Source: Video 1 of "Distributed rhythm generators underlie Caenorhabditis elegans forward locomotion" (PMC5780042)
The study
The authors use targeted light, genetics and lesions in C. elegans to ask where the rhythm of forward body bending is generated, and whether there is one generator or several.

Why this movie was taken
It tests what happens to movement when the front of the body is manipulated. It has four parts with title cards. Part 1 (labelled) is a Pmyo-3::NpHR worm, with a light-driven inhibitor in body wall muscles, given green light (532 nm) on its anterior. From the text, the others should be green light on the anterior of a worm with NpHR in cholinergic neurons, anterior muscle lesion by blue light and miniSOG (Pmyo-3::PH::miniSOG), and a wild-type worm touched on or near the head with a hot wire; their order is not certain. Optogenetic and miniSOG worms are adults in 17% dextran; miniSOG worms were also mechanically stimulated. Hot-wire worms were freely crawling on agar. In at least part 4 a green line follows the body midline and a green triangle should mark the head. The red clock is in seconds and may restart in each part; no scale bar is seen.

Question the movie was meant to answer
How do the front and the rest of the body move when the front is inhibited or lesioned?

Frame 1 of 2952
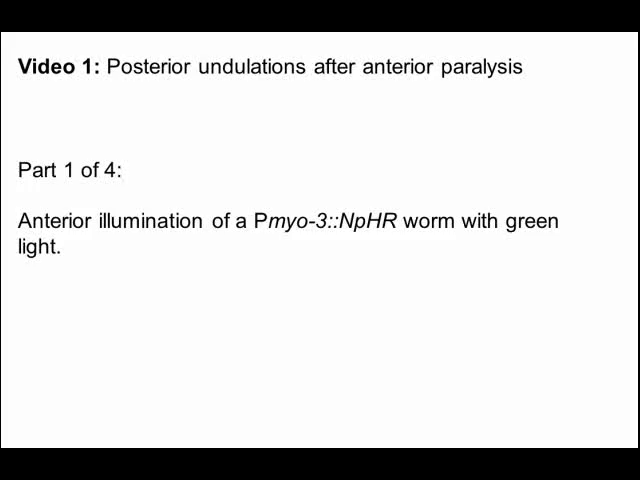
A crawling or swimming C. elegans moves forward by passing dorsal-ventral bends from head to tail. Body wall muscles lie in dorsal and ventral rows; cholinergic B-type motor neurons excite them during forward movement, while GABAergic D-type neurons relax the opposite side. Earlier work showed that B neurons, or circuits containing them, sense bending of the body just ahead and drive the next region to follow. That coupling could carry a single head rhythm down a passive chain, but the trunk might also hold rhythm generators of its own.

Part 1 separates these possibilities at the muscle. The myo-3 promoter puts NpHR, a light-driven chloride pump, in body wall muscle, so green light on the anterior should hyperpolarize and relax those cells without directly silencing the motor neurons. It should flatten the front bends and cut the proprioceptive signal they send backward. If the head is the only source, bending behind it should fade; if the trunk can oscillate, the tail should keep undulating.

No worm is visible yet: this frame is a title card, so the animal's state before light is unknown. Its heading, "Posterior undulations after anterior paralysis", is the authors' conclusion, which the coming frames must support.

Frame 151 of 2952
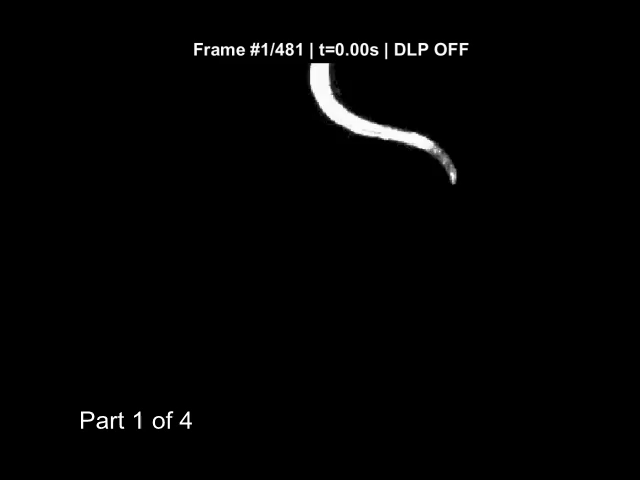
The worm's body wall muscles can still bend it normally here, because the DLP projector is off and NpHR is not yet being driven by the targeted light. This is the baseline before inhibition. The visible part of the body bends one way near its free end and the opposite way further along, so muscle on opposite sides is probably shortened in neighbouring regions, as expected in an undulating worm. A single posture cannot show whether the wave is moving or in which direction.

The free end is probably the head. Contrast seems to come from scattered light, and the granule-filled intestine scatters strongly, whereas the pharynx region is clearer; the dim stretch behind the tip ends abruptly where the intestine would begin. Movement should test this, since a tail could also look dim. The other end lies out of view, so posterior bending cannot yet be fully judged.

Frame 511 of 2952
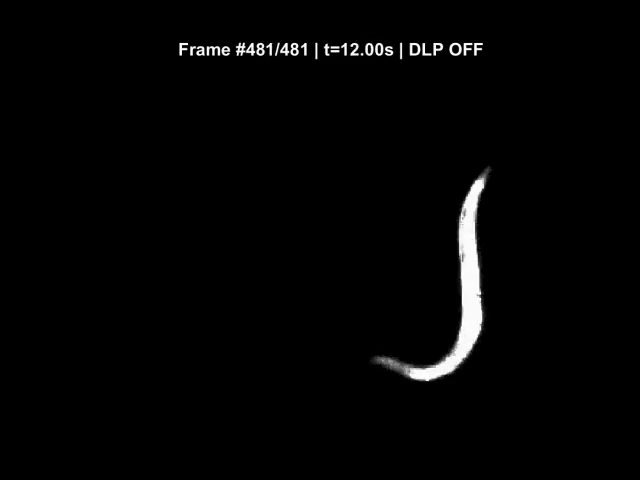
The trunk and tail motor circuits keep a fast rhythm going while the anterior muscles are relaxed by NpHR. Before light, bends start at the head and pass down the whole body about once every 0.8 s. The light comes on just after 4 s over roughly the front 40% of the body; that region straightens within about half a second and its bending falls to about a tenth of its earlier depth, as expected if its muscle is hyperpolarized.

Behind it, posterior muscle continues to alternate sides, with tailward bends about every 0.57 s, for some six cycles until the light goes off at about 8 s. A wave launched before light would have left the tail within about a second, so these are new bends. Their direction suits forward-driving B neurons, and their tempo is faster than the worm's own rhythm before light. The front bends deeply again within about a second of the light ending, so the paralysis is reversible.

Because the straight front offers little bending for B neurons to relay, this favours a rhythm source behind it. It is not decisive: uninhibited head neurons could still send timing signals backward, perhaps at a changed tempo. The targeting confirms that the end with the longer dim stretch is the head.

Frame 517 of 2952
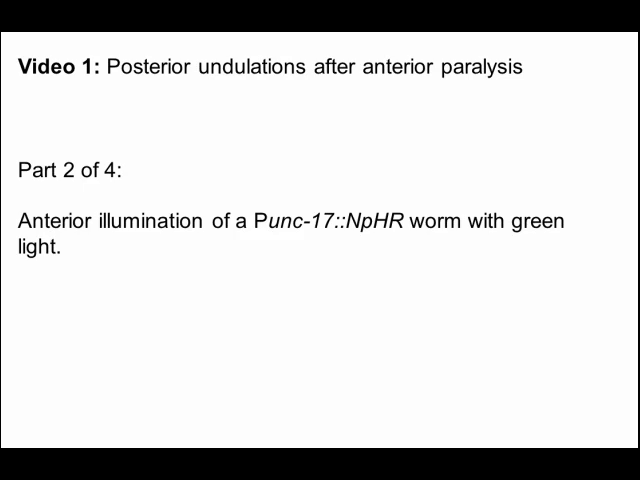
The experiment now moves the block from muscle to the neurons that excite it. No worm is visible yet, only the card naming Punc-17::NpHR. The last view of the Part 1 worm, at 12 s with the light off, still shows a strong bend behind the head, consistent with recovered muscle.

UNC-17 loads acetylcholine into synaptic vesicles, so its promoter should place NpHR in cholinergic neurons, including B-type motor neurons and many head motor neurons. Light on the anterior should hyperpolarize those cells there, depriving local muscle of excitation and the local D neurons of their cholinergic drive.

This addresses the gap left by Part 1, where head neurons could keep signalling backward although muscle was slack. If the tail still undulates, a head rhythm carried by these neurons becomes less likely as its source. Non-cholinergic head neurons would remain active, however, and if the tail stops, lost descending drive, for example from AVB interneurons, could explain it.

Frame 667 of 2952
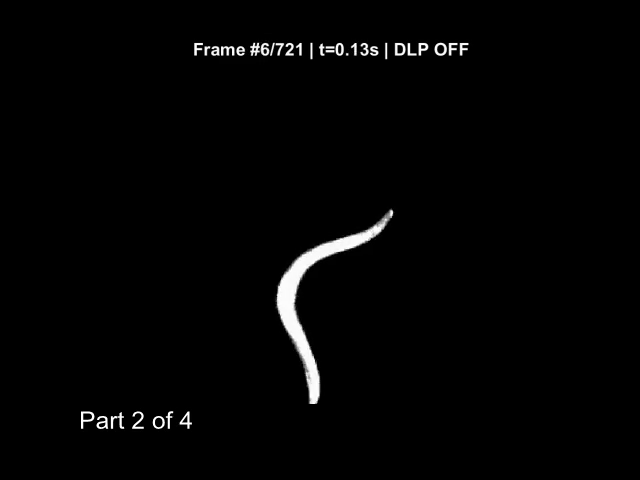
The cholinergic motor neurons can still drive body muscle here, because the DLP projector is off at 0.13 s and NpHR is not being activated by the targeted light. This is the baseline for the neuronal block. The worm holds a deep bend at mid-body, with shallower opposite bends toward both ends, so contracted muscle probably alternates between the dorsal and ventral sides along the trunk. That pattern fits B neurons exciting one side while D neurons relax the other, and it shows that expressing NpHR has not by itself abolished bending. A single posture cannot show whether the wave travels, or which way.

The head and tail cannot yet be told apart. The tapered free end has only a short dim stretch, which could be a tail tip or a narrow view of the pharynx region, and the opposite end is cut off by the edge of the view. The site of illumination should settle this.

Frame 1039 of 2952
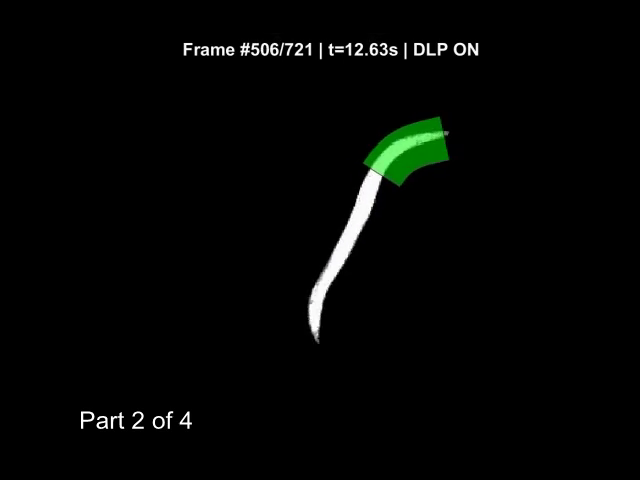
Silencing the anterior cholinergic neurons stops the head's undulation, while the trunk and tail motor circuits keep oscillating. The illuminated end is the head, although its dim tip is short. Before light, bends travel from head to tail about every 0.86 s. The light comes on just after 4 s over about the front third; the front soon stops switching sides and settles into a gentle one-sided arc, so slack muscle here does not mean a straight body.

The last deep bend from before the light leaves the tail by about 4.8 s. From about 5 to 8 s the posterior 40% then cycles every 0.54 s, with shallower bends, mostly to one side, that still travel tailward. This rhythm is faster than the intact one, so losing anterior drive has not slowed it. It weakens to less than a third of that depth between about 8.5 and 10.5 s, perhaps as excitation wanes, then recovers with bends to both sides every 0.7 s or so.

New waves arising seconds into illumination, behind a front that does not match them, favour a rhythm source in the trunk, probably using B neurons. Incomplete silencing and non-cholinergic head neurons remain possible sources of timing.

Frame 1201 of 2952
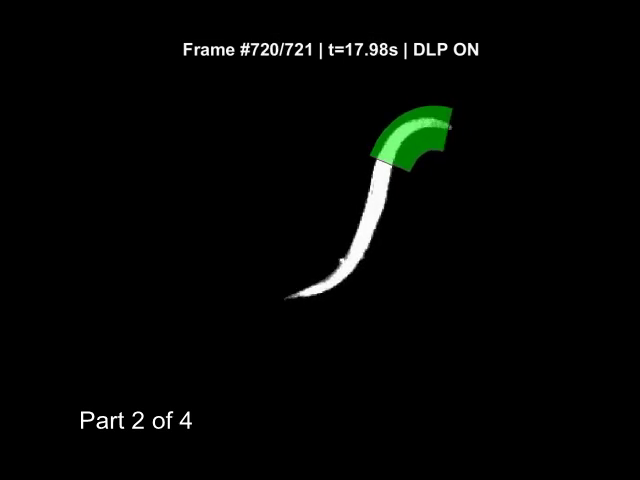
The posterior motor circuits keep cycling under anterior neuronal silencing until the clip ends at 18 s. The tail region switches sides about every 0.35 s, a full cycle of nearly 0.7 s, slightly faster than the whole-body rhythm before light. Each bend appears behind mid-body and moves to the tail tip, the forward direction, so B neurons probably drive it. Bending is shallower around 16-17 s and deep again at 18 s, so the drive to the trunk fluctuates without losing its rhythm.

The front is not fully quiet. Its arc stays on one side but deepens at about 15.3-15.6 s, relaxes from 16 to 17.3 s, and deepens again at 17.6-18 s. The tail completes more than three cycles between these two events, and earlier deep tail bends came without them, so the front is not moving in step with the tail. Some anterior cholinergic neurons may be escaping inhibition, or other inputs may be contracting muscle there.

Because the front's slow, irregular changes do not supply a bend for each posterior cycle, relay of anterior bending is a poor explanation. The result favours a trunk rhythm generator but cannot exclude timing signals from neurons that escaped inhibition.

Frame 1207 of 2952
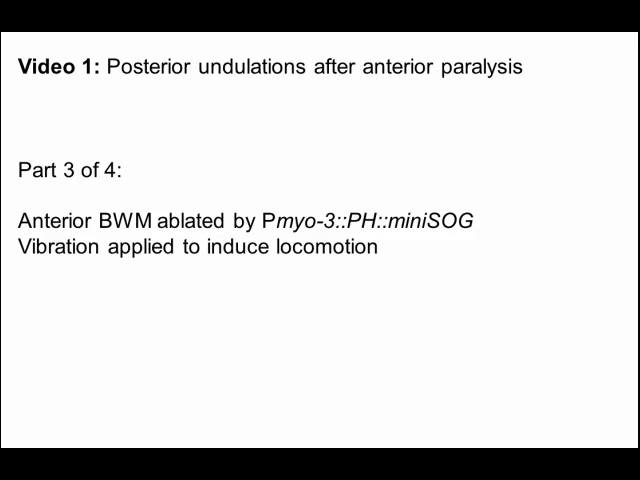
The experiment now returns to muscle, but replaces reversible inhibition with a permanent lesion; only the card for Part 3 is visible. The Part 2 clip ended with the light still on, so recovery of its cholinergic neurons was not shown.

The PH domain anchors miniSOG at the muscle plasma membrane, where blue light makes it generate reactive oxygen that kills the cell. Ablated anterior muscle cannot contract weakly as incompletely inhibited muscle might, so any bending there should be passive or come from surviving cells. This tests the muscle-driven, proprioceptive route more strictly than Part 1, but head neurons probably survive and could still signal backward.

The card says vibration was used to induce locomotion, probably through mechanosensory neurons that excite command interneurons. Such stimuli often evoke reversals in intact worms, so wave direction matters: only head-to-tail bends would bear on the forward rhythm, whereas tail-to-head bends would implicate A-type motor neurons.

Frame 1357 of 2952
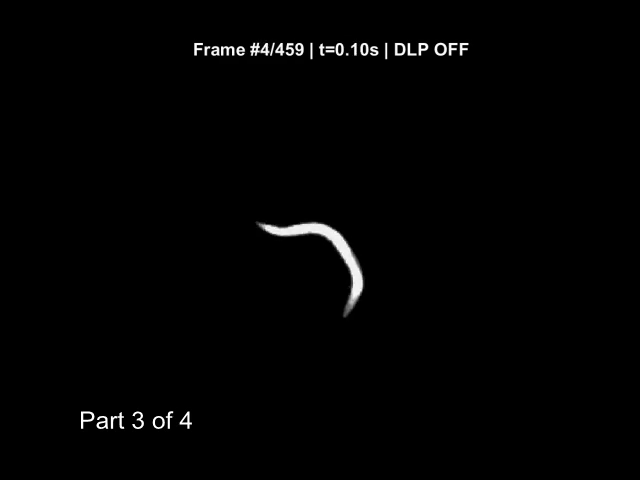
The worm's surviving body wall muscles probably still bend the trunk. The light is off at 0.10 s, so any weakness at the front should come from muscle already killed by miniSOG, not from ongoing illumination. One end curves gently one way, while the middle and the far end curve the other, consistent with dorsal muscle shortened in one region and ventral in the next. Dead or damaged muscle can also hold a fixed curve, however, so a single posture cannot separate active contraction from passive shape.

The whole body is in view, so both ends can be compared. The end with the longer dim stretch is probably the head, where the pharynx scatters less light than the intestine, and the finely pointed end the tail. The head in Part 2 had only a short dim tip, so this cue is weak and the reading tentative. If correct, the front is not straight, but only a bend that changes sides would argue for working muscle there. Neither a vibration response nor wave direction can yet be judged.

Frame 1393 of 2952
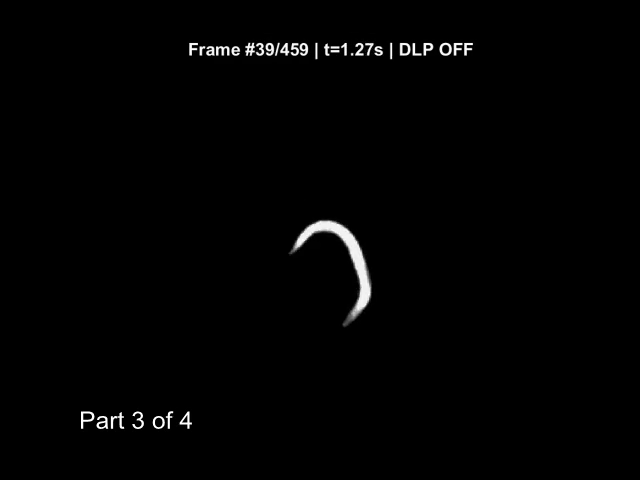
The posterior motor circuits drive a fast, rhythmic undulation while the front barely bends, as expected if miniSOG has destroyed muscle there. The trunk and tail form one deep arc at 0.27 s. By 0.60 s that bend survives only as a hook at the tail tip, with the opposite bend ahead of it. The opposite bend deepens near the tail by 0.93 s, and the first arc returns at 1.27 s. This is a cycle of about 1 s, which dead muscle or a fixed curve cannot produce.

The bends travel toward the pointed end. The still end should be the lesioned head, supporting my tentative orientation, so the wave runs head to tail and probably uses B neurons.

The front stays curved to one side, slightly more when the trunk arcs the same way, probably because the trunk bends it passively. With so little front bending to relay, a trunk rhythm source is favoured, but surviving head neurons could still send a rhythm backward.

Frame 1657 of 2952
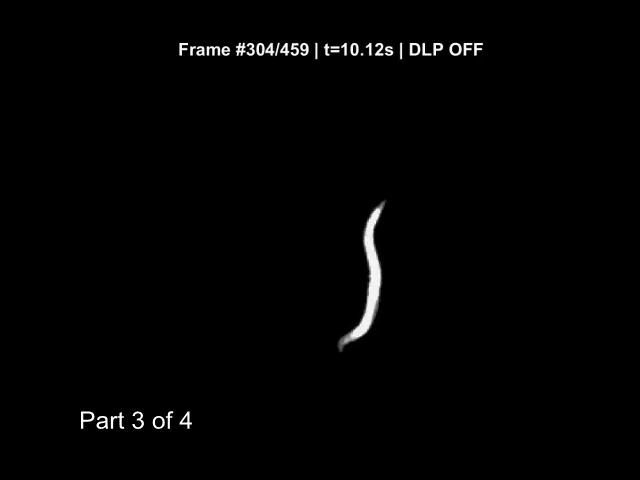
The trunk and tail motor circuits undulate without a break to 10 s, so the rhythm is not a brief leftover from before recording. Opposing surviving muscles take turns about every 1.1 to 1.2 s, with only slight slowing. Each bend begins near mid-body and travels to the tail tip, which is the direction of forward movement, so B neurons are the likely drivers.

The lesioned front stays curved to one side through all these cycles and varies by only a few percent of the posterior bending. The trunk probably nudges it passively, so bends are not being passed down from the head. The nose gradually comes to kink slightly the other way by 8-10 s. Some muscle at the very tip may have survived, or drag may be bending it, but this slow change does not supply a bend for each trunk cycle.

The worm also moves head-first by about a third of a body length, mainly after 6 s. That would fit forward thrust, but with nothing fixed in view, drift or movement of the view is also possible; the direction of the waves is the better evidence.

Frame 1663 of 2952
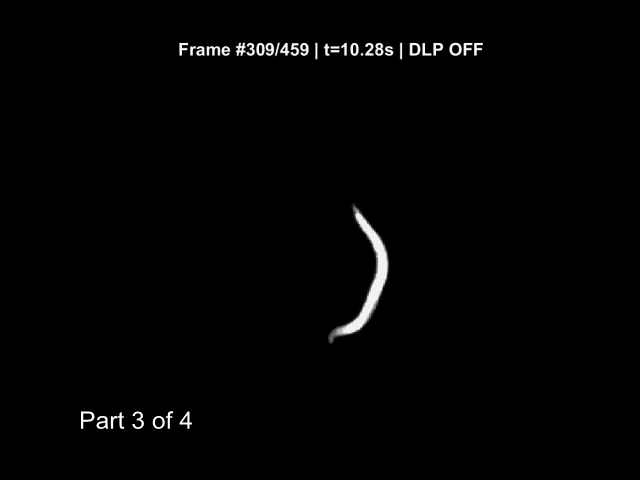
The posterior muscles swing the tail quickly to the other side, so the drive to the trunk is still fast and strong late in this clip. At 10.12 s the tail region curves opposite to the mid-body; by 10.28 s the mid-body arc has deepened and extended into it, leaving only a slight opposite hook at the tail tip. Replacement of the old bend from in front fits a head-to-tail wave, probably with B neurons exciting one side as D neurons help the other relax. Such a large change in about 0.17 s is compatible with the earlier cycle of about 1 s, though two postures cannot measure frequency.

The front keeps the same one-sided curve and nose kink while the tail reverses. It turns and shifts largely as a unit, probably pushed by the trunk. The kink therefore shows no clear fast head rhythm here, but neither surviving tip muscle nor drag is ruled out.

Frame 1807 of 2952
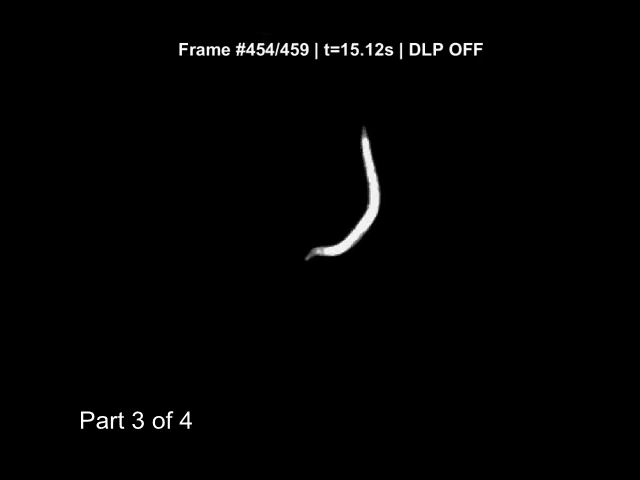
The trunk and tail muscles keep trading contraction until almost the end of this clip, and the waves still run from mid-body to tail. This is the forward pattern, so B neurons probably still drive it and a reversal is unlikely. The cycle has lengthened only to about 1.2 s, while the bends have become about a third shallower than in the first seconds. The vibration-evoked drive may be fading.

The lesioned front holds its one-sided bend throughout. The nose kink varies a little but never changes sides and shows no beat matching the tail, so there is no head bend for the trunk to copy.

The whole body nevertheless shifts tail-first by about half its length. Waves moving tailward would push the worm head-first, so this shift is probably drift in the dextran or movement of the view, not a gait. Posterior rhythmicity and its forward direction are well supported here; silent timing signals from surviving head neurons are not excluded.

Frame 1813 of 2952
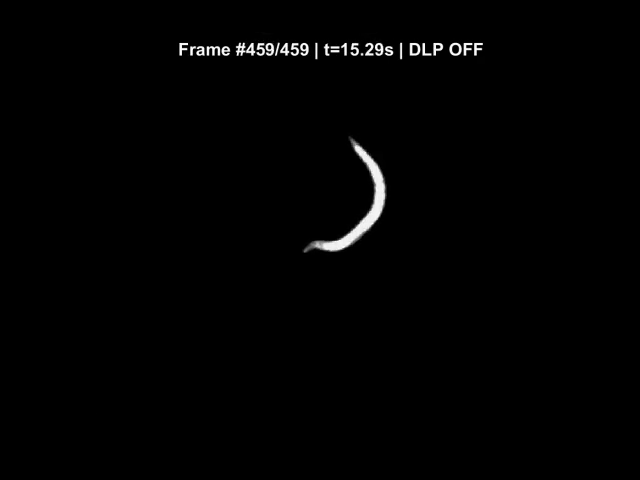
The trunk muscles again deepen a bend and extend it toward the tail, as one more step of the forward wave. At 15.12 s the bend is concentrated in the mid-body, with the region behind it nearly straight and only a slight opposite curve at the tail tip. By 15.29 s, the end of the clip, the arc takes in much of the posterior body and the tail has swung toward its concave side. B neurons probably drive this, with each region recruited after the one ahead of it.

The lesioned front keeps its one-sided curve and nose kink while the tail swings, so no matching head bend is seen feeding this one. Surviving head neurons could still supply timing.

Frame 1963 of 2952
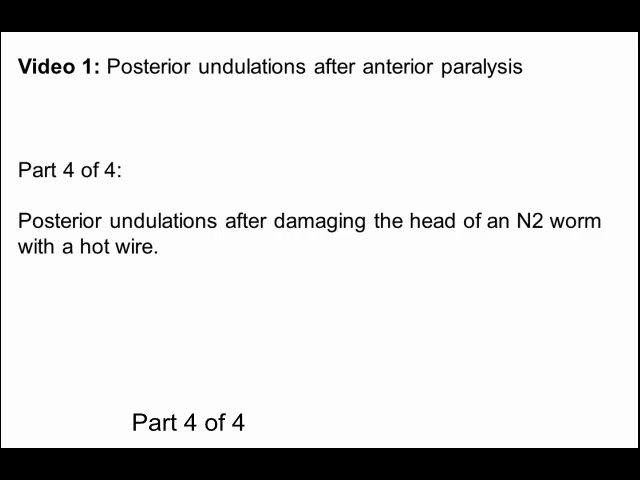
The experiment now damages the head bluntly, with heat rather than a cell-specific tool; no worm is visible yet, only the card naming an N2 (wild-type) animal and a hot wire. Heat at the head could kill muscle, motor neurons and parts of the nerve ring together, so it addresses the gap left by Part 3, where surviving head neurons might still have timed the trunk. It also removes any concern that NpHR or miniSOG expression alters the circuit.

The cost is precision. The depth of the burn is unknown, and some head neurons may survive. The cell bodies of command interneurons such as AVB also lie in the head, so a silent tail could mean lost descending drive rather than a lost rhythm. Noxious heat commonly evokes reversals in intact worms, so direction again matters: bends that start behind an immobile head and travel tailward would best support a trunk generator for forward movement.

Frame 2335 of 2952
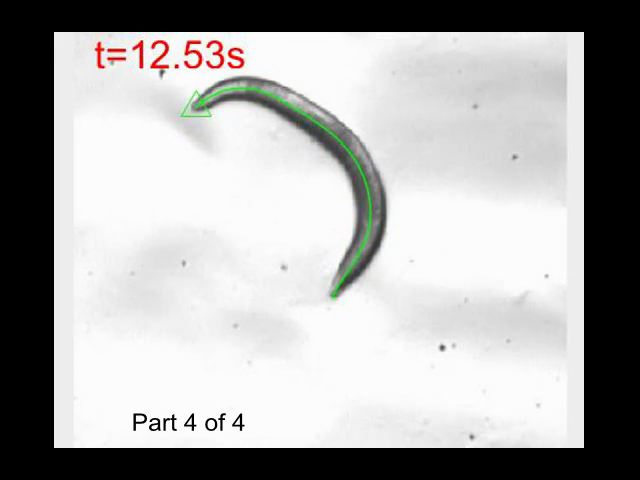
The wild-type worm's posterior motor circuit is oscillating weakly behind a motionless head. The body holds the same one-sided arc in one place and makes no progress, so it looks still. Yet small waves start near mid-body and travel to the tail from the beginning of the clip to 12.53 s, about every 1.3 s, weakening only around 5-6.5 s. They move the body wall sideways by roughly 5-8% of the body's width, and both edges shift together, so the body itself is flexing.

The tailward direction is that of forward movement, so B neurons are likely drivers. The head and anterior third show no matching bends, so the waves are not visibly handed down from the front. This is the pattern expected if the trunk can generate its own rhythm, here without any transgene or light.

The small amplitude may reflect lost descending excitation, for example from AVB, whose cell body lies in the head, or the resistance of agar. The wire's contact is not seen, so the burn presumably came before this clip and its depth is unknown; surviving head neurons could still supply timing. The worm is not simply in a heat-induced quiescent state, because its trunk stays rhythmic.

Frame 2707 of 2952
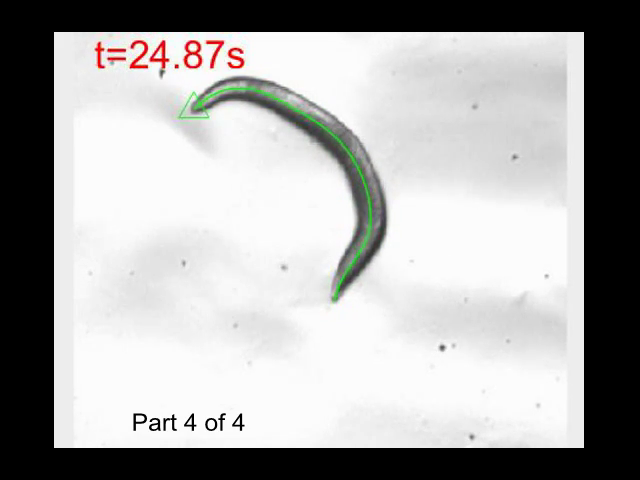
The wild-type worm's trunk keeps producing small head-to-tail waves for another 12 s, so this is a sustained rhythm and not a brief twitch. About eight or nine more waves pass from mid-body to the tail, one every 1.4 s, only slightly slower than before. Their amplitude varies, with a larger wave at about 22-23 s. Apart from a brief shake of the whole body near 12.5-14 s, the head and anterior third hold their arc and show no bend to match them.

The waves are short and slow: each takes about half a second to cover a tenth of the body, so more than one fits into the posterior half. Passive relaxation or a slow change in muscle tone would not travel or repeat like this, so posterior muscles must be taking turns, probably under B neurons with D neurons aiding the opposite side.

The bends only ripple an arc that never changes sides, and they give no progress. Lost descending drive or the load of the agar could keep them small. Their presence favours a trunk rhythm generator, while surviving head neurons remain a possible pacemaker.

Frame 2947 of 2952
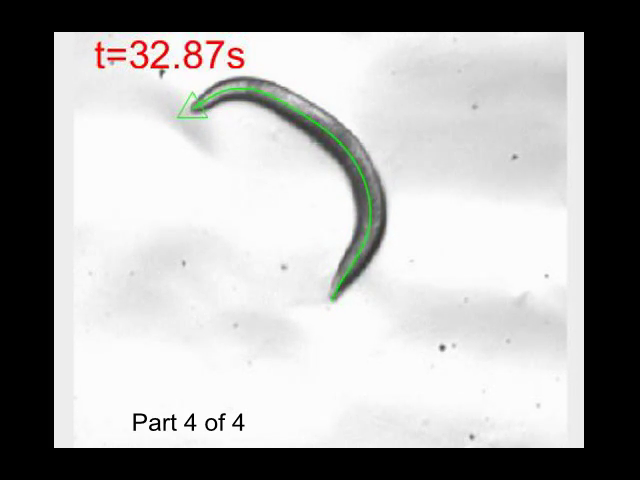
The wild-type worm's posterior circuit pauses and then restarts its waves with the head still motionless. The rhythm fades at about 25.3-26.5 s, then four waves pass from mid-body to tail between about 26.5 and 31.5 s, among the largest of the clip and roughly 1.5 s apart, before bending nearly stops by 32 s. The bend ahead of the tail rounds and sharpens as each passes. The worm still makes no progress.

A rhythm that stops and starts again is hard to explain as passive recoil, and the tailward travel fits forward-driving B neurons. The slightly longer and less even interval than earlier suggests that the drive is intermittent. The anterior third drifts slightly but shows no bend that precedes each wave.

This wild-type worm therefore supports a trunk rhythm generator, in agreement with Parts 1 to 3. Its waves remain small, perhaps because head interneurons such as AVB no longer excite the trunk fully, and head neurons that survived the burn could still contribute.

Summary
In *C. elegans*, B-type motor neurons excite body wall muscle during forward movement while D-type neurons relax the opposite side, and bends pass from head to tail. With NpHR in anterior muscle (Part 1), whole-body waves came about every 0.8 s before light; during light the front straightened while the posterior made tailward bends about every 0.57 s, and the front recovered within about a second of light off. With anterior cholinergic neurons inhibited (Part 2), the front held a one-sided arc. The posterior cycled every 0.54 s at 5-8 s, weakened until about 10.5 s, then cycled every 0.7 s to the end at 18 s, against 0.86 s before light. After anterior muscle lesion and vibration (Part 3), the posterior undulated tailward every 1.1 to 1.2 s for the whole 15 s clip, while the front held one curve. The hot-wire worm (Part 4) stayed in place with a still head, but waves displacing the body by only about 5-8% of its width ran from mid-body to tail every 1.3 to 1.5 s, with a pause near 26 s.

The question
The movie answers this. When the front is inhibited or lesioned, it bends little or keeps one curve, while the trunk and tail keep undulating in the forward, head-to-tail direction. All four parts show it: Part 1 (frames 151-511), Part 2 (frames 667-1201), Part 3 (frames 1357-1813) and, at small amplitude, Part 4 (frames 1963-2947). Posterior bends start behind the affected region without a matching anterior bend, and in Parts 1 and 2 they run at a different tempo from the intact rhythm. This strongly favours a rhythm source behind the head. It does not prove one, because head neurons survive in Parts 1 and 3, silencing may be incomplete in Part 2 and the burn is not mapped in Part 4. The number of generators is not shown.

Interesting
1. The posterior rhythm ran faster under anterior inhibition than the same worm's rhythm before light: 1.2 to 1.8 bends per second in both Parts 1 and 2, later about 1.45 in Part 2. Anterior bending may normally hold the trunk to a slower pace. The speeding is clear in these two worms, its cause uncertain. Repeat in many worms, with light but no retinal, and compare inhibition of the front with inhibition of the tail.

2. In Part 2 the posterior rhythm nearly faded from 8.5 to 10.5 s and returned, and the front arc deepened twice later (15.3-15.6 and 17.6-18 s) without following the tail's cycle. Drive from neurons escaping inhibition may fluctuate. Confidence is low. Image calcium in AVB and B neurons, and vary light intensity.

3. The heat-injured worm kept the rhythm but at very small amplitude and without progress, so rhythm and amplitude may be controlled separately, with head interneurons such as AVB mainly setting strength. Agar resistance could also limit bending. Confidence is low to moderate. Activate AVB or B neurons optogenetically after the burn, and repeat in fluid.

